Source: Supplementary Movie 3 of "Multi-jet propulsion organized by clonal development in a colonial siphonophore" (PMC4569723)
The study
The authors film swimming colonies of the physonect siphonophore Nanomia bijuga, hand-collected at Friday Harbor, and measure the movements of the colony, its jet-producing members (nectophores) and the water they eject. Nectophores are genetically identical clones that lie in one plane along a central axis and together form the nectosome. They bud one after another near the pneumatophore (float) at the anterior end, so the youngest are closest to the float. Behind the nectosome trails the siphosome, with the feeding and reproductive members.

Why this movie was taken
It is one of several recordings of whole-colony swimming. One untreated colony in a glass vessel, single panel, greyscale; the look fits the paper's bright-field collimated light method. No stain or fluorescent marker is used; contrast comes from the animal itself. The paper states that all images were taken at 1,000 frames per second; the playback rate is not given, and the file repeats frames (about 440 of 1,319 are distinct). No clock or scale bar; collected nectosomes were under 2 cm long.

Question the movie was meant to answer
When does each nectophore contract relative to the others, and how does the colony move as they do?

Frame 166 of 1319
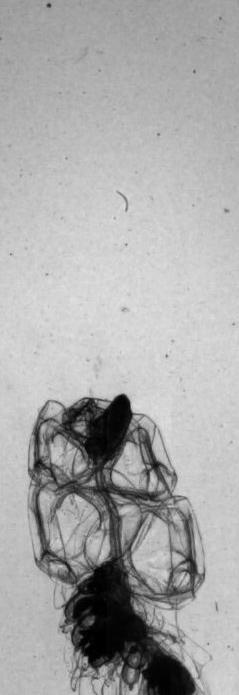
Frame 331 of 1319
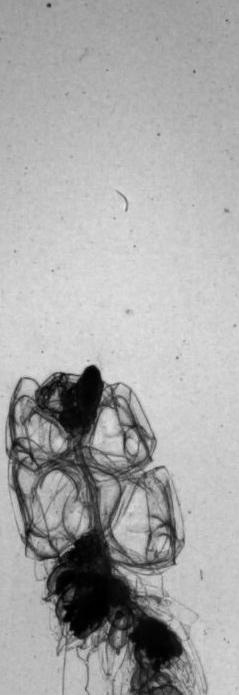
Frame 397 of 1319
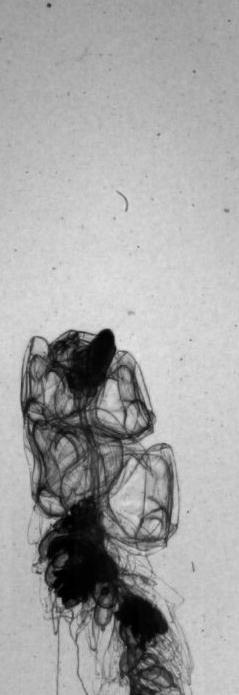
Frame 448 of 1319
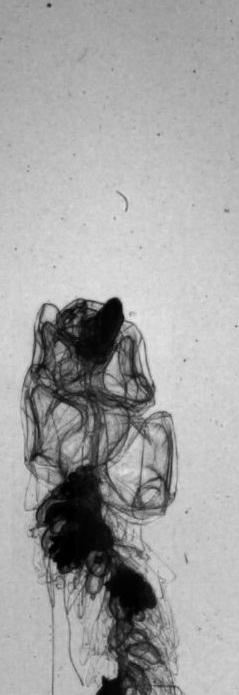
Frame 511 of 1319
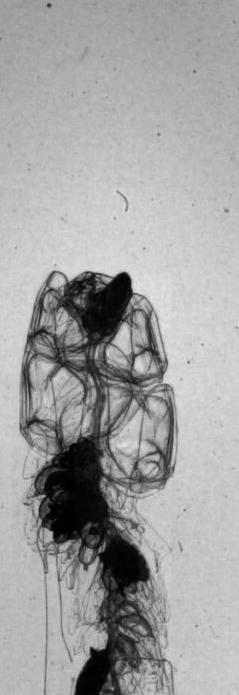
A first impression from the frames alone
Two young bells may run on different private periods and only coincide once. The frames show the first-firing young bell at its tightest near 115-130, 440-450, about 800-820 and 1150-1165, a spacing of roughly 320-370 frames. The young bell opposite is tightest near 440-450 and 885. It already looks folded and reopening in frames 1-76, so it had perhaps just fired, which would make its spacing about 440. The older bell across the stem peaks only near 400 and 1200, and its partner not at all. My inference is that the one near-synchronous young pair (360-450) could be two unequal rhythms drifting through coincidence rather than a command crossing the stem. A 440-frame rhythm would put that bell's next pulse near the end of the file, where its mouth looks more folded. There are few cycles, and the prior pulse is inferred.

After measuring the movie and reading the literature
Two young swimming bells pulse at different rates
In one clip of one siphonophore colony, a young jet bell fired four times while the one opposite fired twice, and they fired together once; the slower bell missed its predicted next beat, so fixed private clocks are not shown.

The claim needs long records with many intervals per bell and a test of phase resetting. Neither exists in the files, and the one prediction that could be tested failed. What follows is one clip of one colony.

I stabilised the movie on the float and stem base and followed four mature bells by darkness, outline and the flip of the mouth flap. The first reader's timing is good. The right young bell fires four times, 325, 361 and 346 frames apart. The left young bell fires twice, peaking at 445 and 889. The older left bell fires twice, the older right bell not at all on its own. The young bells fire together in 1 of 4 right-bell pulses, six frames apart at the peak.

All three right-bell intervals are shorter than the left bell's one complete interval and its open last one. That is a real difference in this clip, but too few values for significance. As the file opens the left bell is finishing a relaxation; comparison by eye suggests an earlier interval of 480-510 frames, not 440. At the end, a 440-460 rhythm predicts a new onset near frame 1250-1268. Through 1318 the outline is flat and darkness at rest, while the same measures show both real pulses plainly. A strict 440-frame period is therefore not supported; a slower, loose rhythm remains possible.

Whether the joint stroke was chance or a signal is undecided. The older left bell led, but which young bell followed first depends on the onset measure. Independent bells would give such a coincidence about 18% of the time under my assumptions. When the older bell fired again the left young bell stayed silent. Against full independence, all four left-side onsets lie within about 90 frames of a right-bell onset, an untested afterthought.

Fig. 5 of the source, also a four-bell colony, shows young bells with irregular, overlapping intervals, near-coincident in the first three cycles and within about 50 ms in 5 of 6 pulses (by-eye values). That counts against bell-specific periods and against a single rare coincidence as a general rule. No other movie tests rhythm.

A paper on Nanomia septata already says bells generate swims endogenously, probably from marginal pacemakers, with measured spread between bells. I favour loosely timed individual pacemakers with weak or occasional coupling, at about even odds; the cause is inferred, not seen. What is left as new is the interval count for this clip.

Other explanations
1. Strict unequal fixed periods, the first reader's form (about 7%). For: RY is regular (CV 5%), LY slower. Against: LY's missing onset, irregular Fig. 5 intervals.
2. The joint event was a spreading signal, or the bells are coupled with variable delay (about 35%; compatible with pacemakers at other times). For: LO led both young bells by either onset method; excitation spreads between bells in N. septata with neighbour delays of under 42 or over 66 ms; three successive near-coincidences in Fig. 5; all LY and LO onsets lie near RY onsets. Against: the order of the two young bells depends on the onset measure; LO's second pulse did not recruit LY; real time per frame is unknown. Chance is adequate too: with an assumed LY period of 430-520 frames, independent bells give at least one onset within 11 frames 18% of the time; for Fig. 5 peaks p=0.14 (mean gap) and 0.13 (three within 25 ms). Neither rejects independence or shows it.
3. Steering commands or feedback choose which bell fires (about 6%). Not tested.
4. Artefact of roll or overlap (about 2% for the pulses; real for RO's rise and likely for LY baseline drift).

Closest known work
Nearest: PMC4569723 (source, opened). Fig. 5 already shows two youngest bells with unequal, irregular intervals that coincide and separate. Left as new: only the interval counts for this clip.
PMC13327542 (opened, passages): N. septata bells generate swims endogenously, thought to come from pacemakers in each bell's nerve ring; asynchronous swims arise spontaneously; spread delays measured. Same proposed mechanism; no per-bell rhythm comparison in the passages read. It cites Mackie 1964 and 1978, not opened.
PMC6784285 (opened, passages): N. bijuga steady forward swimming can be asynchronous; turning typically uses one apical bell. No interval comparison in the passages returned.
PMC3206948 (search opening only): interacting pacemaker centres in one box jellyfish.

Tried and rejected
Looked for a late LY pulse (none to 1318) and a weak LY pulse at 1130-1200 (small outward shift). Tested the coincidence against chance here (18%) and in Fig. 5 (p=0.14 and 0.13): undecided. Tried to match this clip to a stretch of Fig. 5 by eye: no match. An ordered LO-LY-RY spread was dropped as a firm claim because tangent onsets reverse the two young bells. Real time per frame not established.

